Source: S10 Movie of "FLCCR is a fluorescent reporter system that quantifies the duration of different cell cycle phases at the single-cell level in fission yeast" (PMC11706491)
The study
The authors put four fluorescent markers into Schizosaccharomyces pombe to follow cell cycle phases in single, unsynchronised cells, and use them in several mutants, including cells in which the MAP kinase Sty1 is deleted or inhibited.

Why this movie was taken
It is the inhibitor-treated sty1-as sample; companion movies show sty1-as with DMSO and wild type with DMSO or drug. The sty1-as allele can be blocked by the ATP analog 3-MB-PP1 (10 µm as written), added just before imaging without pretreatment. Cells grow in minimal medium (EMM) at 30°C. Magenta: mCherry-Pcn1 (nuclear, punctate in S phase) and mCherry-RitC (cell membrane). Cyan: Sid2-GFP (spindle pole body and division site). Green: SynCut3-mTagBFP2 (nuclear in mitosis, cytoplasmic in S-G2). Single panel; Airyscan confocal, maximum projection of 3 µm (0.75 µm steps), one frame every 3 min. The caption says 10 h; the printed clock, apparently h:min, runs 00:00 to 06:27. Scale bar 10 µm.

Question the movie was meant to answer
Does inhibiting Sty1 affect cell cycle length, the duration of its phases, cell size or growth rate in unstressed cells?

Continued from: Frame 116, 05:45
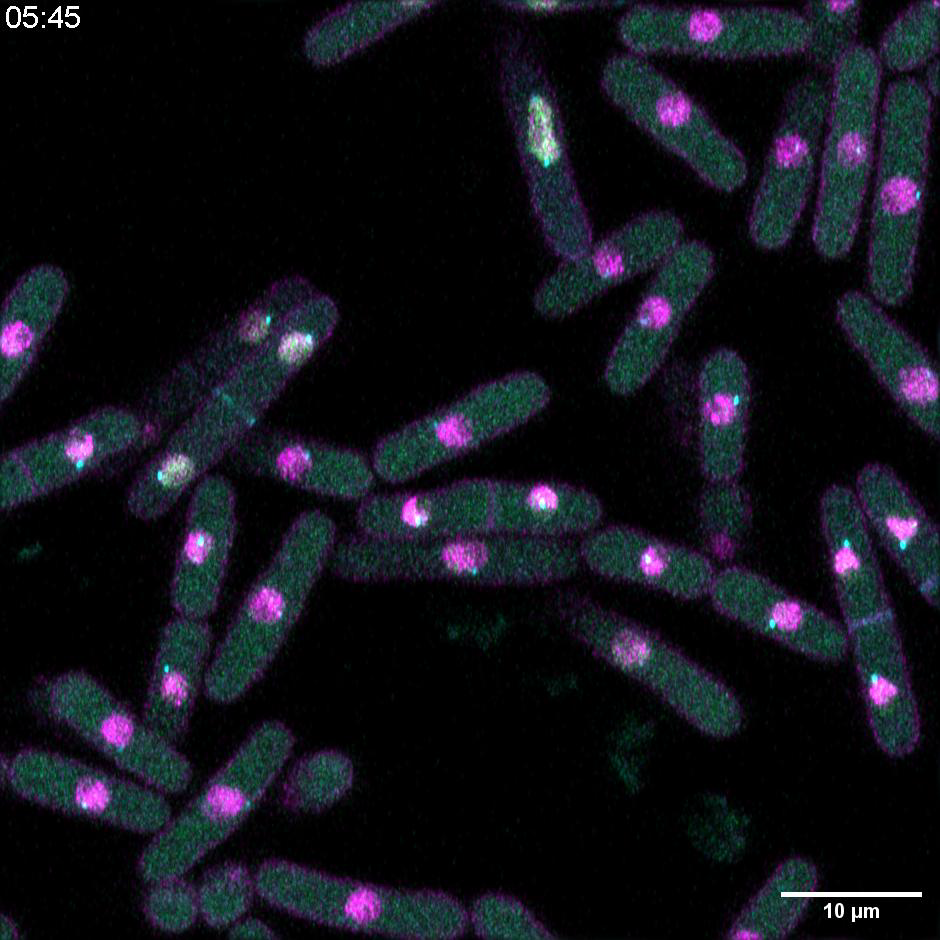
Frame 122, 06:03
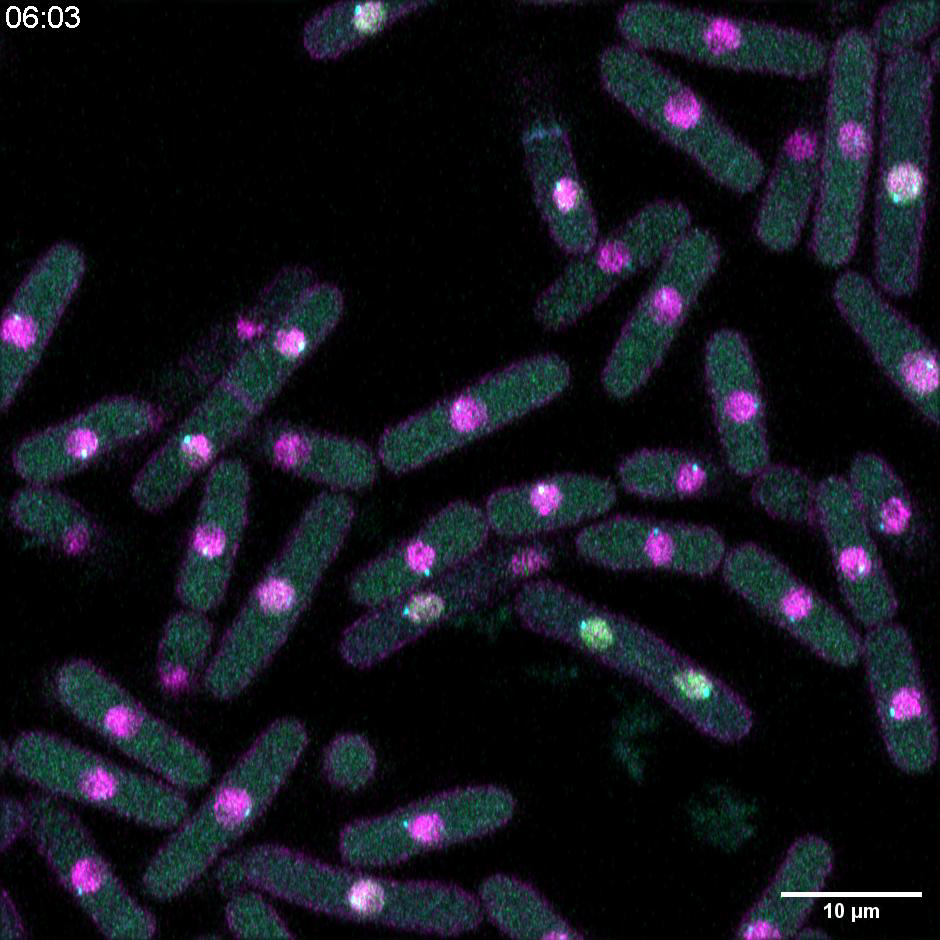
Two more G2 cells complete the run from Cdk1 activation to chromosome segregation within about 15 minutes, so the core mitotic machinery still works briskly after six hours in the inhibitor. The suspected lower diagonal cell filled its nucleus with SynCut3 by 05:51 and emptied its cytoplasm by 05:54. Its nucleus stretched between Sid2 poles, pinched into an hourglass at 06:00 and had divided by 06:03. This cell is about 20 µm long; its upper end had been out of depth. The neighbouring cell, at least 18 µm, divided almost together with it.

The upper upright cell segregated its chromosomes by 05:48 and has had Sid2 at mid-cell since 05:51. In the long left diagonal cell, Sid2 left around 05:57–06:00, exposing a RitC partition. The upper horizontal and right-hand upright pairs hinged apart, the latter giving daughters about 10 µm long.

Three more cells accumulate nuclear SynCut3; the two fully visible ones are only about 17–18 µm. A central interphase cell gained roughly 1 µm, so growth before entry persists and entry size remains broad.

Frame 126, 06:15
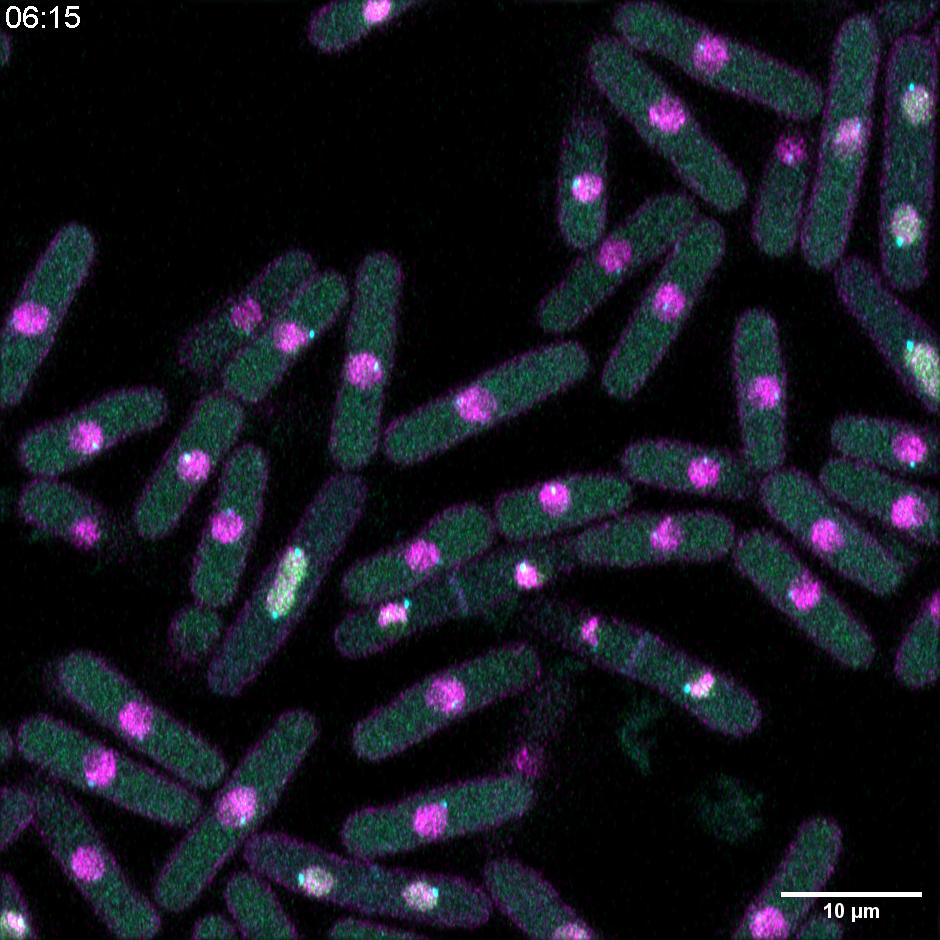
Two cells exit mitosis and build septa while three or more segregate chromosomes or prepare to, so the cycle shows no slowing at M phase after more than six hours in the inhibitor. In the lower diagonal cell and its neighbour, SynCut3 drains from the daughter nuclei from 06:09, as expected when Cdk1 activity falls, and the poles swing inward in the diagonal cell. Sid2 crosses both cells by 06:09 and is already fading from the diagonal one at 06:15, leaving RitC membrane, although tilting of its upper half may hide some signal. As in earlier mitotic exits, Pcn1 first brightens on one side of these nuclei while SynCut3 lingers on the other, perhaps because Pcn1 is loading onto chromatin with the nucleolus left dark.

The right-hand upright and bottom cells, both about 18 µm long, divided their nuclei by 06:12–06:15. The left-centre cell, of similar length, emptied its cytoplasm of SynCut3 by 06:09 and now stretches its nucleus between Sid2 poles.

The left diagonal pair hinged apart by 06:15, about 15 minutes after Sid2 left, giving daughters of roughly 11 µm. The central interphase cell gained about 1 µm. Entry near 18 µm thus recurs, but only the controls can assign it to Sty1.

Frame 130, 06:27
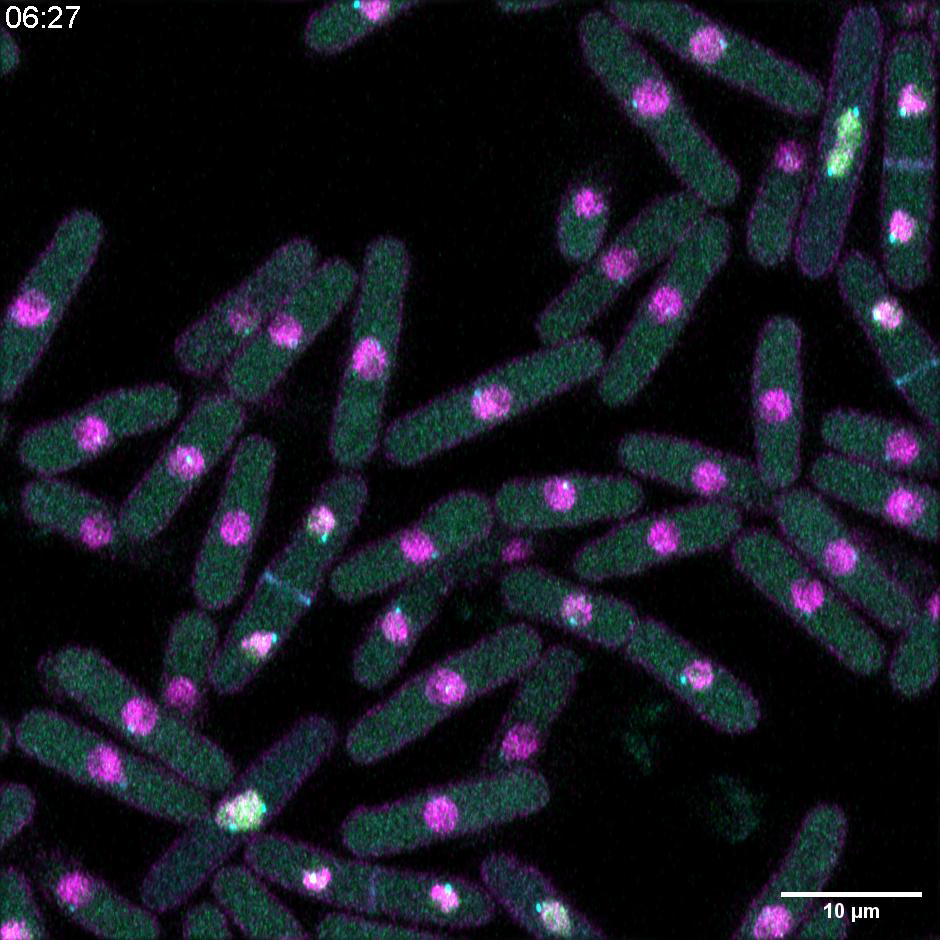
Fission yeast cells are still moving from G2 through mitosis into septation when the recording ends, so six and a half hours of Sty1 inhibition has not stopped the cycle. In the left-centre cell, about 18 µm long, the nucleus divided by 06:18, Sid2 spanned mid-cell by 06:24, and the poles swung inward as SynCut3 drained. Sid2 also marks septa in the right-hand upright and right-edge cells, and is fading from the bottom cell as Pcn1 dominates its nuclei.

The neighbouring upright cell, near 19 µm, and the lower-left diagonal cell, near 18–19 µm, emptied their cytoplasm of SynCut3 by about 06:21–06:24. The upright cell's nucleus now stretches between Sid2 poles.

The lower diagonal pair hinges apart at 06:27, roughly 10 minutes after Sid2 left, within the spread of earlier pairs. Its neighbour's halves have apparently separated too, though tilting hides when.

Overall, entry size (about 16–21 µm) varied more than mitotic timing. If Sty1 matters here, G2 is the likelier target, but this movie alone cannot show that inhibition changed cycle length, size or growth rate.

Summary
Fission yeast grow at their tips through G2 until Cdk1 switches on mitosis, then stop lengthening appreciably while they divide. Nearly every step of this cycle continued for 6.5 hours in 3-MB-PP1. Two cells were already in late mitosis at 00:00. In each wave that followed, SynCut3 entered the nucleus, and within about 15–20 minutes the nucleus stretched and split between Sid2-marked poles. SynCut3 then drained out, as expected when Cdk1 activity falls, and Sid2 moved to mid-cell, reaching the septum roughly 20–30 minutes after entry (01:45, 02:27–03:18). Sid2 usually stayed there about 10–18 minutes and left a RitC-marked partition between Pcn1-rich nuclei, consistent with S phase before separation. Daughters usually hinged apart 9–18 minutes later, one pair after only 6–9. Cells entered mitosis at about 16–21 µm: around 18–20 µm between 01:00 and 02:00, many at 20–21 µm near 03:00, and several at only 16–19 µm near 05:00. Daughters measured roughly 9–12 µm.

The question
The movie answers the question in part. Cells exposed to the inhibitor keep growing, segregating chromosomes and septating (02:03, 03:57, 05:09, 06:27), so none of these strictly requires Sty1 activity, provided that the drug blocks it fully. The control fields suggest where an effect could lie. Mitotic or septating cells averaged about 18.5 µm here (26 cells), against about 17 µm in sty1-as with DMSO (22 cells) and about 16–16.5 µm in wild type with the drug (17 cells). Isolated interphase cells grew at about 3–4 µm per hour both here and with DMSO, in the few that could be followed. Two DMSO cells timed in detail took 20–24 minutes from mitotic entry to septal Sid2 and separated about 12 minutes after it left, much as here. This pattern fits a modest delay at G2/M (cells lacking Sty1 divide long in other work, PMC6946801) with little effect on M phase or growth. However, this is one field per condition, the ranges overlap, entry size did not rise with time in the drug, and cells were already about 18–20 µm in the first two hours, so an effect of the allele or chance is not excluded. Cycle length was not compared.

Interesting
1. Cells born large re-entered mitosis sooner. Two daughters born at about 11–12 µm around 03:36–03:45 entered near 05:00 after about 75–85 minutes, whereas one born at about 9–10 µm around 03:10 took about 110 minutes. All three entered within minutes of one another, at about 16–19 µm. This suggests that size control still shortens G2 in large cells when Sty1 is inhibited. Confidence is moderate for these lineages and low for the rule, with three cells; full tracking could test whether birth length predicts G2 duration.

2. The step from Sid2 leaving the septum to daughters separating varied from about 6 to 18 minutes, with no obvious link to length, so a fixed timer is unlikely. Septum digestion or mechanical freedom to hinge may set it. Confidence is moderate, because crowding and tilting affect when separation is visible. Septum stains and glucanase mutants, with separation timed in many cells, would test this.

3. Pcn1 brightened first on one side of nuclei leaving mitosis while SynCut3 lingered on the other (00:42, 06:15), perhaps because Pcn1 loads onto chromatin away from the nucleolus. The same pattern appears in the DMSO control, so it does not depend on the inhibitor. It could instead reflect uneven nuclear import. Confidence is low. Faster imaging with nucleolar and replication markers, or blocking replication licensing, would separate these explanations.

